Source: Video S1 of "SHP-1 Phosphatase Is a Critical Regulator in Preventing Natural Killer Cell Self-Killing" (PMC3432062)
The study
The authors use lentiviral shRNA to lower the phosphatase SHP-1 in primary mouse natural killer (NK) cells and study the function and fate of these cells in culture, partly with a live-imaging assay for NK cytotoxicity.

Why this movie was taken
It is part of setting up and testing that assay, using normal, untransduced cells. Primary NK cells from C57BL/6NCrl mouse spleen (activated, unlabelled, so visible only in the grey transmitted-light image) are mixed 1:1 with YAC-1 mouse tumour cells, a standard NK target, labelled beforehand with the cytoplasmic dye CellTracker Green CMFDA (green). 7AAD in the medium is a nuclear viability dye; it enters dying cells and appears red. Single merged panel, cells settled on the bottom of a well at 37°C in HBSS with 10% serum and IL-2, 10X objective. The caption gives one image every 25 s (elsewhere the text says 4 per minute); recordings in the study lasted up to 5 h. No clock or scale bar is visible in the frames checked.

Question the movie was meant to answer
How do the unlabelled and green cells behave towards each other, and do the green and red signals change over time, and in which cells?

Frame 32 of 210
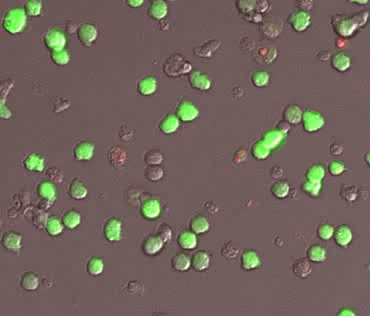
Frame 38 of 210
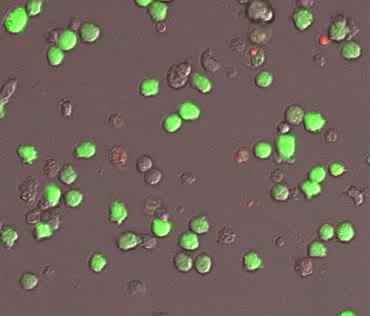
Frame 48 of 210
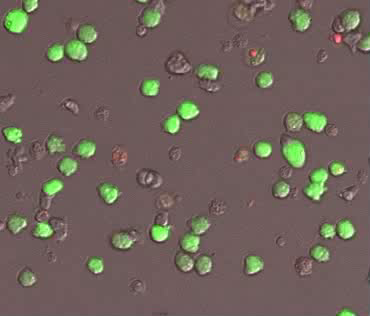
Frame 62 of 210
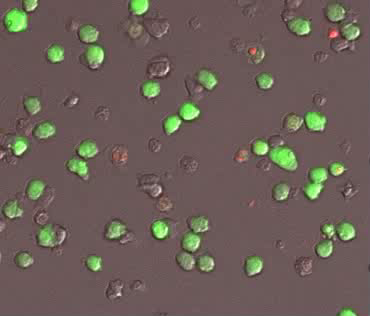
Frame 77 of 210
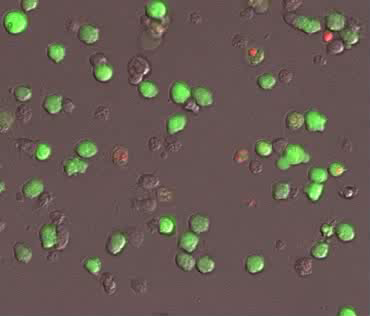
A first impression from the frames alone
Two opposite orders of dye change suggest two kinds of membrane failure. The frames show some targets losing most CMFDA in one or a few frames with little 7AAD at first (around frames 20, 52, 134, 178), while others gain a 7AAD tint over many minutes and keep much of their CMFDA. A single permeability threshold would not easily give both orders. Inference: large lytic lesions versus small or late leaks, perhaps perforin-dominated versus apoptotic death, or different amounts of protein-bound CMFDA. According to the earlier notes, target-only leaks do not gain the tint.

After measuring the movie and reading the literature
Targets leak dye suddenly or slowly while dying
In this one movie three tumour cells lost most of their green dye almost at once and began to redden two images later, and three reddened slowly while keeping much of their green, but sudden green loss was at least as frequent in the tumour-only control, where no cell turned red.

The control counts against the strongest version of this claim. In targets filmed alone, at least 6 of 58 tracks lost about 45-70% of their green in one frame, against 3 of 64 tracks with killers present. Sudden dye loss is therefore not specific to killer attack, and the test of opposite order cannot be completed because green was display-clipped at the critical moment.

What is seen? When a target membrane fails, green dye leaves and 7AAD enters. After subtracting blue to remove transmitted light, three tracked targets lost 64-71% of their green within one or two frames; all three passed the red threshold two frames later. A fourth does so by eye. Three others, including the lobed target and its smaller neighbour, reddened over tens of frames, with bleach-corrected green 0.95-1.07 of start at red onset and 0.44-0.73 at the end. Four bright live references did not gain red, so the tint is not bleed-through.

This supports two speeds in six cells, not two proven orders. In the sudden cells the short lag may only be 7AAD entry and binding. In the slow cells early green loss may be hidden, and one red signal is a compact spot that may be a fragment. One further cell lost green gradually long before reddening and fits neither class, and control cells lose green at intermediate speeds too. A continuum remains possible.

Cause is untested. One sudden loser had no visible killer contact in sampled frames from about 72 to its burst at 199; two others, one of them the by-eye cell, had a killer attached. None of six control losers reddened in 17-87 frames of follow-up, but nothing else in that movie reddened either, so whether 7AAD would have shown is unknown, although the paper says it was present. Perforin versus apoptosis needs reporters and perforin-deficient killers.

The source paper describes one sequence, green loss then 7AAD; the only figure of this experiment, S2, shows stills without kinetics. The nearest opened paper, PMC2980494, already reports abrupt versus partial-then-slow calcein loss in killer-cell targets; PMC5216932 reports fast granule and slow Fas routes. What is left is the relative timing of 7AAD in six cells.

Verdict: a small dual-dye example of a known contrast in speed; opposite order unproven, mechanism untested. The more useful by-product is abrupt dye loss in a control captioned as showing none.

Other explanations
1) A continuum of leak rates seen through clipping and bound dye. For: clipping at red onset, cell 43, intermediate control losses, only 3+3 cells. Against: a 64-71% step in one or two frames versus tens of frames in the six classed cells. About 25%.
2) Sudden loss is spontaneous, handling- or light/dye-driven lysis rather than an NK hit. For: at least 6 of 58 target-only tracks do it, no fewer than 3 of 64 with NK cells; in sampled frames cell 26 has no visible NK contact from about 72 to its burst at 199. Against: cell 869 and the by-eye cell at 132-134 have an NK cell attached; 0 of 6 control losses were followed by red during 17-87 frames of follow-up. About 40% for cell 26, lower for the others; not decided.
3) Control losses lack red because 7AAD was absent or scaled down there. For: nothing in that movie reddens, even dark unlabelled bodies. Against: the paper states 7AAD was present and Fig. S2B shows its channel with a few tiny specks. Not separable.
4) Bleed-through, overlap or background as the tint: rejected for tracked cells; bright live references stay near R 3-10.
5) The red spot in cell 35 is an attached or ingested dead fragment: about 30%. If so, only 2 gradual cells remain.

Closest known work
PMC2980494 (opened), nearest: NK killing in microwells gave two distinct calcein patterns, an initial partial drop then slower leakage, or almost instant complete leakage; about half of slow-dying cells bleb, abrupt ones swell and burst. Same: two speeds. Differs: one dye, no viability-dye timing; its fast class is >75% loss, so my 64-71% steps would not meet its cut-off. Left as new: only the 2-frame lag of 7AAD in 3 cells, the slow tint with retained green in 3 cells, and the control's sudden losses.
PMC5216932 (opened): primary human NK cells kill slowly by FasL/caspase-8 and rapidly by granule/granzyme B, shown with reporters. Differs: no dye-order data.
PMC3464457 (opened): calcein loss as death readout; wells with targets alone control for spontaneous death.
PMC3171411 (abstract only): perforin pores not observed by propidium iodide uptake in target cells.
PMC3720895 (abstract only): two death modes after electric pulses, including early membrane rupture.

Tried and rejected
Bleed-through, drifting transmitted light and the frame-202 jump as source of the tint (R-B with live references). Duplicate frames: none. Whole-movie linking gave short or swapped tracks; the six classed cells were checked in crops. Swollen target of frames 8-20: loss precedes entry and the fixed ROI drifted off. Cells 43, 11 and 76: gradual or mixed, overlapped, not classed; 43 counts against two clean classes. Video S7 not measured. A search for reporter-based apoptosis versus necrosis by NK cells did not return such a paper.

